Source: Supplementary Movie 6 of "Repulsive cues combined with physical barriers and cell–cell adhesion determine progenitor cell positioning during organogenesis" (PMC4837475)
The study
The authors use live imaging, genetic perturbation and simulations in zebrafish embryos to ask how primordial germ cells (PGCs), the motile precursors of gametes, are positioned in the region where the gonad develops.

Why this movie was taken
It is a high-magnification view of one PGC near the developing gut in a live, anaesthetised embryo, filmed by SiMView light-sheet microscopy from about 25 hours post fertilization; no gut-removing treatment is mentioned. By the labels in the frames, red is PGC actin (Lifeact-Ruby, used to mark actin structures at the cell front). Green is both the gut (sox17:egfp transgene) and the PGC Golgi (farnesylated EGFP, used to mark the cell back). The published caption gives these two colours the other way round; follow the frame labels. White arrows were added by the authors to show the cell's polarity. Single panel, dorsal view, anterior up. The printed clock starts at 0.0 min and ends at 15.5 min, consistent with about 30 s per distinct frame; some frames are repeated. Scale bar 5 µm.

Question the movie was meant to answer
How do the actin distribution, polarity and movement of a PGC behave over time when it is near the gut?

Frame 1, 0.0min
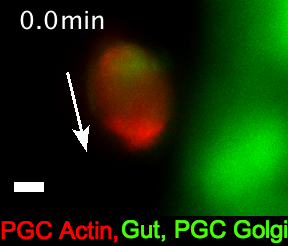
A primordial germ cell (PGC) sits beside the endoderm of the developing gut, which lies along the midline between the left and right germ-cell clusters. Earlier work shows that zebrafish PGCs migrate toward Cxcl12a, which they sense through Cxcr4b, and reach the gonad region by about a day of development. They advance by blebbing: actomyosin contractility raises internal pressure, the membrane balloons out at the front, and actin-rich structures there help sustain forward movement, while the Golgi trails at the rear. Arrival therefore poses a problem: the attractant stops being expressed at the target at the end of the first day, yet the cells stay motile (PMC8260996), so something else, such as adhesion or a surrounding tissue they cannot enter, must keep them in place. This movie asks how one cell's polarity and movement play out next to the gut.

At the start, the PGC is clearly polarized. Lifeact-Ruby is concentrated in a cap at its posterior end, and the Golgi marker gathers at the opposite, anterior end, so its front faces posteriorly, nearly parallel to the gut and tilted slightly toward it. The elongated body, roughly 14 by 18 µm, fits a motile state, but one frame cannot show movement. A few micrometres appear to separate it from the gut, whose blurred edge leaves contact uncertain.

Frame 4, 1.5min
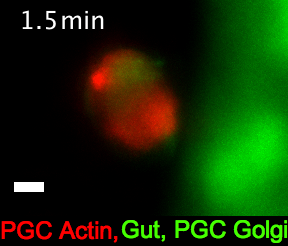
The PGC is losing its single posterior front and reorganizing its actin at two sites. Over the first minute the posterior Lifeact-Ruby cap spreads and dims, and by 1.5 min its strongest part has shifted to the posterior flank facing the gut. Meanwhile, a faint patch on the anterior flank away from the gut becomes a streak by 1.0 min and then a compact, intense focus. Such a change within a minute fits local actin assembly or cortical gathering, possibly driven by myosin contraction; Lifeact alone cannot tell these apart.

The Golgi remains anterior, so the old axis persists even as the actin distribution no longer matches it. The cell barely travels: its gut-facing side bulges about a micrometre toward the gut while its anterior end draws in by a similar amount. The new focus could be an emerging front pointing away from the gut, or contractile actin at the rear; only later Golgi position and movement can separate these.

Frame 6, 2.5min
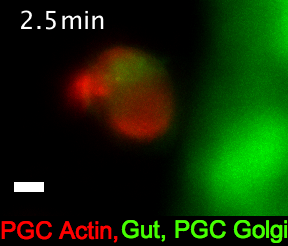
The PGC pushes out a new protrusion away from the gut, favouring the idea that the flank focus marked an emerging front rather than a contracting rear. By 2.0 min the Lifeact-Ruby focus has broadened into an intense band, with a faint, actin-poor bulge just outside it, while the actin patch facing the gut has largely faded. Thirty seconds later an actin-rich lobe extends about 3–4 µm past the former flank, joined to the body by a narrower neck.

A dim bulge that then gains actin fits blebbing: pressure probably lifts membrane off the cortex, cytoplasm flows in and a new cortex assembles. The weaker inner spot at the neck could be remnant cortex. Actin-driven extension remains possible at this sampling.

The posterior end draws in 1–2 µm and keeps a moderate actin rim, but the body has not followed the lobe. The Golgi still lies anteriorly, not opposite the protrusion, so repolarization is incomplete.

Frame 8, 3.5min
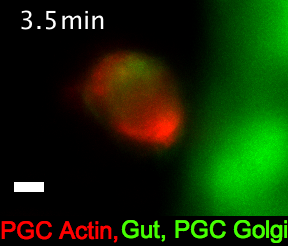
The PGC abandons the protrusion pointing away from the gut and rebuilds its front at the posterior, gut-facing corner. By 3.0 min the lobe has drawn in slightly but is still actin-rich, while Lifeact-Ruby is already rising at that corner. By 3.5 min the lobe has collapsed into a rounded flank with only a faint haze beyond it, and the corner holds the brightest actin in the cell. The outward focus was therefore a short-lived competing front at most, not a lasting reversal.

The overlap suggests two sites competing, perhaps for actin or polarity regulators, with cortical contraction pulling the losing bleb back in; part of the lobe could instead have left the focal plane. The Golgi stayed anterior throughout and now lies roughly opposite the new front. In other work on PGCs, movement of the centrosome to the rear comes late and follows the front-rear axis rather than setting it (PMC8260996), so the Golgi may simply record the older axis. The front corner advances about 2 µm toward the gut and the body elongates along this axis, but contact remains unresolved.

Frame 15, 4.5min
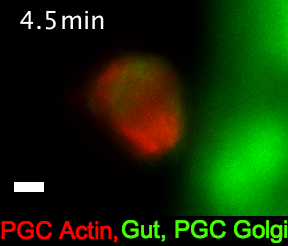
The PGC's front reaches the gut, stops gaining ground toward it and starts turning posteriorly along it. Lifeact-Ruby at the gut-facing corner builds to a dense cap at 4.0 min, when the authors mark contact. Thirty seconds later the cap has dimmed and spread, its brightest part has shifted to the posterior tip, and that tip has extended by about half a micrometre, or about 1.5 µm since 3.5 min. The gut-facing edge has not advanced, so the endoderm behaves like an obstacle, although the blurred boundary means the contact itself rests on the authors' label.

Resistance from the gut may divert cytoplasm and new membrane expansion to the freer posterior side, while cortical actin at the contact disassembles or redistributes. A contact-triggered signal could do the same, but this cell also dispersed its actin cap in the first minute without marked contact, so spontaneous turnover remains possible. The Golgi stays anterior: the front has swung, but the cell has not reversed. A weak actin band on the outer anterior flank strengthens slightly, too little to call a new front.

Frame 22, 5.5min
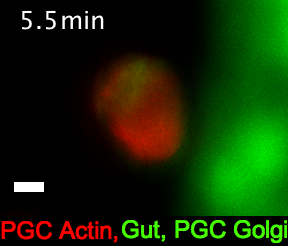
The PGC briefly becomes bipolar, then its posterior front prevails again. At 5.0 min the actin band on the outer anterior flank sharpens into a distinct streak while a small bright focus persists at the posterior tip, and the authors mark both poles. The weak band seen at 4.5 min was therefore the start of this second pole. By 5.5 min the streak has faded to a small patch, without an obvious bleb, while Lifeact-Ruby spreads through a broader, rounder posterior end that has advanced just under a micrometre.

The two sites probably compete for shared actin or polarity regulators, so neither yet drives sustained movement. Contact with the gut may have weakened the original front enough to let a rival form, but the cell did much the same before marked contact. The second pole arose beside the anterior Golgi, so a nearby Golgi does not prevent actin enrichment, as expected if organelle position follows the axis rather than directing it. The Golgi signal now stretches inward, perhaps an early rearrangement or a change of focal plane.

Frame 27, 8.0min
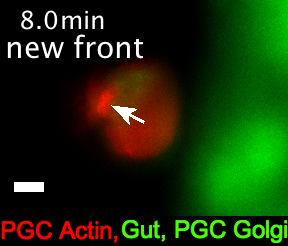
The PGC switches its front from the gut-facing posterior to the flank pointing away from the gut. Until 7.0 min the posterior keeps its broad Lifeact-Ruby cap and the rival patch vanishes, yet the cell rounds up and gains no ground toward the gut. At 7.5 min an actin streak reappears on the outer anterior flank, inside a dim bulge. By 8.0 min it is an intense bar with a hazy, actin-containing lobe reaching roughly 3 µm beyond the former edge, while the posterior cap dims. The authors mark this as a new front.

The bar at the lobe's base could be old cortex left behind by a bleb, or actin bundles gathering behind an expanding front. This is the third enrichment in this region, suggesting a lasting bias there, perhaps reinforced by the blocked gut side.

The Golgi is compact anteriorly again, so its inward stretch was transient. It still lies beside the new front, and the gut-facing edge has withdrawn by less than a micrometre, so reversal is incomplete.

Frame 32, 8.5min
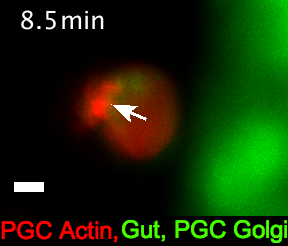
The PGC consolidates the front pointing away from the gut and lets its old posterior front fade. Within 30 seconds the Lifeact-Ruby bar condenses into a larger, brighter focus about 1 µm farther out, with an arm reaching anteriorly toward the Golgi. The surrounding lobe gains actin but its outer limit barely advances, while the posterior cap dims almost to the level of the cell body.

The outward shift and filling of the lobe argue against the bar being only old cortex left behind. Actin is probably assembling or being gathered at the base of the protrusion, where in other work on PGCs actin-rich bundles accumulate behind expanding blebs. The simultaneous posterior loss fits competition between fronts, though it does not prove that actin moves from one to the other.

The body has scarcely followed, with the gut-facing edge withdrawing by less than half a micrometre. The Golgi remains anterior, beside the front, so the actin has switched sides before the rear has. The similar lobe at 2.5 min collapsed, so persistence is still untested.

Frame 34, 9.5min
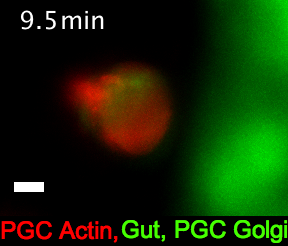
The PGC keeps its front on the side away from the gut, but renews it with a second protrusion aimed more anteriorly. By 9.0 min the outer haze of the first lobe has drawn in, and the brightest Lifeact-Ruby has moved about 2 µm anteriorly along the flank. By 9.5 min an actin-rich lobe pushes out from this new site, reaching 2–3 µm beyond the 9.0 min edge. The older lobe lingers beside it as a dim, actin-poor bulge.

The front therefore outlasts its individual lobes, unlike the one that collapsed after 2.5 min. The cell is probably placing successive blebs within one polarized domain, with cortical actin turning over as the domain shifts, though a steadier actin-driven extension is possible.

The body now begins to follow: its gut-facing and posterior edges each withdraw about 1 µm. The Golgi remains anterior, so the cell has not simply rotated, and its rear is still not opposite the front. The posterior cortex regains a little diffuse actin, but no focused rival front.

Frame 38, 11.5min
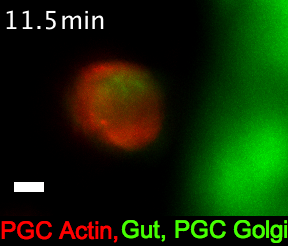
The PGC shifts its body away from the gut, but its front disperses as it does so. At 10.0 min Lifeact-Ruby condenses into an intense streak beside the Golgi on the outer anterior edge. The streak then thins and fades, and by 11.5 min a broad, moderate crescent of actin lines the outer flank. The lobe's neck disappears and its base widens with little outward gain, while the gut-facing edge withdraws about 1.5 µm; the gut itself shifts by somewhat under 1 µm the other way, which adds to the gap. The cell body has therefore flowed into the protruded space instead of pulling the protrusion back, as it did after 2.5 min, and contractile pressure probably drives this.

The posterior cortex draws in about 1.3 µm by 11.0 min while regaining a broad actin cap, then rebounds by roughly half as much. That cap could be a rival front or contractile cortex squeezing the former front forward. A small actin spot marks the indentation between the two domains, possibly folded or remnant cortex.

The Golgi spreads inward but stays anterior, so the rounder cell has moved off the gut without a settled front-rear axis.

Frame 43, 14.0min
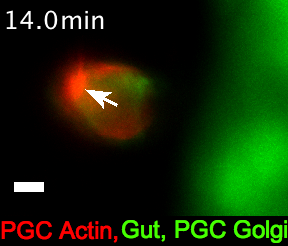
The PGC re-establishes a front pointing away from the gut, and its body moves off with it. Until 12.5 min the cell stays nearly round and drifts about half a micrometre back toward the gut, with a modest actin streak anteriorly. A separate Lifeact-Ruby focus appears on the outer flank at 13.5 min and becomes the cell's most intense actin by 14.0 min, where the authors mark the front.

In those 30 seconds the whole cell shifts about 2 µm outward and anteriorly: the outer edge extends while the gut-facing and posterior edges draw in by 1–2 µm, and the gut hardly moves. This is the fastest body movement so far, and it comes as the focus intensifies. Contractile pressure probably moves cytoplasm toward the new front. The posterior cap fades without protruding, making contractile cortex more plausible than a rival front.

The compact Golgi now sits at the anterior, gut-facing corner, across the cell from the front though not exactly opposite. It hardly changes place while the cell body moves outward past it, so the new alignment probably owes more to body movement than to Golgi transport. Sustained departure remains to be shown.

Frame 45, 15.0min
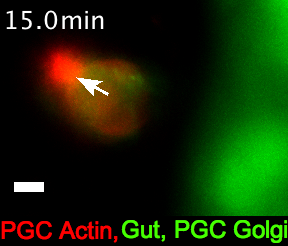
The PGC drives its front outward faster than its body follows, and so elongates. Over the first 30 seconds, the Lifeact-Ruby focus enlarges and shifts mainly anteriorly, and the outer edge advances about 1 µm. In the next 30 seconds it becomes a rounded, actin-filled protrusion extending roughly another 1.5 µm. Over the whole minute the gut-facing edge draws in by only about 0.5–1 µm and the posterior edge by about half a micrometre or less, so the cell lengthens from about 18 to 21 µm. Front expansion is therefore outrunning the rear, whereas at 14.0 min front and rear shifted together. No actin-poor bulge is resolved, so either a bleb filled with actin within one sampling interval or actin assembly pushed the edge directly.

Actin fades along the anterior cortex and remains weak posteriorly, leaving one dominant front. The Golgi dims and partly disperses but stays at the anterior, gut-facing corner, across the cell from the front, so the reversed axis holds. The cell has begun to leave, but one minute cannot show sustained migration.

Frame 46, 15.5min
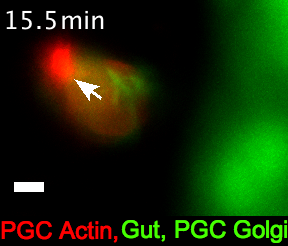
The PGC holds its front away from the gut and fills the space behind it, ending the movie with its polarity reversed relative to the gut. Lifeact-Ruby stays very intense and tightens into a narrower cap that shifts about 1 µm farther anteriorly. Cytoplasm broadens the neck behind the cap, as expected if contractile pressure feeds the protrusion, and the posterior actin rim stays weak. The gut-facing edge barely moves, so the body advances in steps.

The Golgi brightens again as branched strands at the anterior, gut-facing corner, so its dimming at 15.0 min was transient, perhaps a focal shift. It now lies across the cell from the front, with a weak actin patch beside it.

The front first faced posteriorly and toward the gut; it now points outward and anteriorly, while the Golgi has moved much less. The gut thus acts like a barrier that PGCs turn away from. In other work, PGCs that touch the gut lose actin at the leading edge and form a new front away from it (PMC8260996). One cell, with spontaneous actin switching before marked contact, cannot prove that contact caused this reversal.

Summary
PGCs move by contractile pressure expanding a front, often as a bleb, while local actin supports it and cytoplasm and rear follow. This cell's polarity was labile beside the gut. At 0.0 min its Lifeact-Ruby cap faced posteriorly, with the Golgi anterior. Actin then gathered on the flank away from the gut, where a lobe formed at 2.5 min and collapsed by 3.5 min as the gut-facing posterior front returned. After the authors marked gut contact at 4.0 min, that front stopped advancing toward the gut and extended posteriorly. The cell was briefly bipolar at 5.0 min, then its posterior front prevailed until about 7.0 min. At 8.0 min a front formed away from the gut. The body followed over 9.5–11.5 min, but the front dispersed. It re-formed at 13.5–14.0 min, when the whole cell shifted about 2 µm in 30 seconds, and then extended ahead of the body. By 15.5 min the gut-facing edge lay about 6 µm back from its position at contact, while the gut had shifted about 1 µm the other way. Front competition and contractile squeezing are probable mechanisms; neither was measured directly.

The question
Near the gut, the PGC repeatedly redistributed actin, lost its gut-facing front, built one on the opposite side and moved away. The movie answers the descriptive question clearly for this cell: compare 3.5 min with 8.0 and 15.5 min. Reversal was stepwise, with a relapse to a nearly round state around 11.5 min, and the Golgi lay across from the front only from about 13.5–14.0 min. It answers only partly whether the gut causes reversal. Contact rests on the authors' label at 4.0 min because the gut edge is blurred, and an outward lobe had already formed at 2.5 min. Another PGC in the same study turned repeatedly over two hours without touching the gut or another PGC (Supplementary Movie 8), so turning alone is not evidence of contact. Other work does describe loss of front actin at the gut followed by a new front away from it (PMC8260996). Sustained departure is not shown.

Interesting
Actin repeatedly concentrated on the outer or outer anterior flank (1.5, 5.0, 7.5–8.0 and 13.5 min), including before marked contact. This could reflect a lasting cortical bias or an external cue. Cxcl12a is less likely, because it is no longer expressed at the target by this stage (PMC8260996). The recurrence is clear, the cause a guess. Compare cells with and without gut, and cells far from it.

Actin changed sides by 8.0 min, when front and Golgi stood at roughly a right angle around the cell centre; they were about 130° apart only at 13.5–15.0 min. The compact Golgi stayed within about a micrometre over most of the last six minutes while the body moved outward past it, so body movement probably created much of the alignment. The lag fits other work in which the centrosome reaches the PGC rear late and follows the axis (PMC8260996). I am moderately confident, though rotation could contribute. Track nucleus, centrosome and Golgi in 3D, and induce fronts by optogenetic Rac activation.

The 2.5 min lobe collapsed, whereas the body flowed into the space opened by the 8.0–9.5 min lobes. Posterior actin stood above the level of the cell body at 2.5 and 10.0–11.5 min, when outward fronts failed or dispersed, and below it at 8.5 and 14.0–15.5 min, when they held. Losing the opposing front may decide whether a protrusion persists. Confidence is low from one cell. Image membrane, myosin and actin faster across many cells, and locally activate RhoA at the opposite pole.

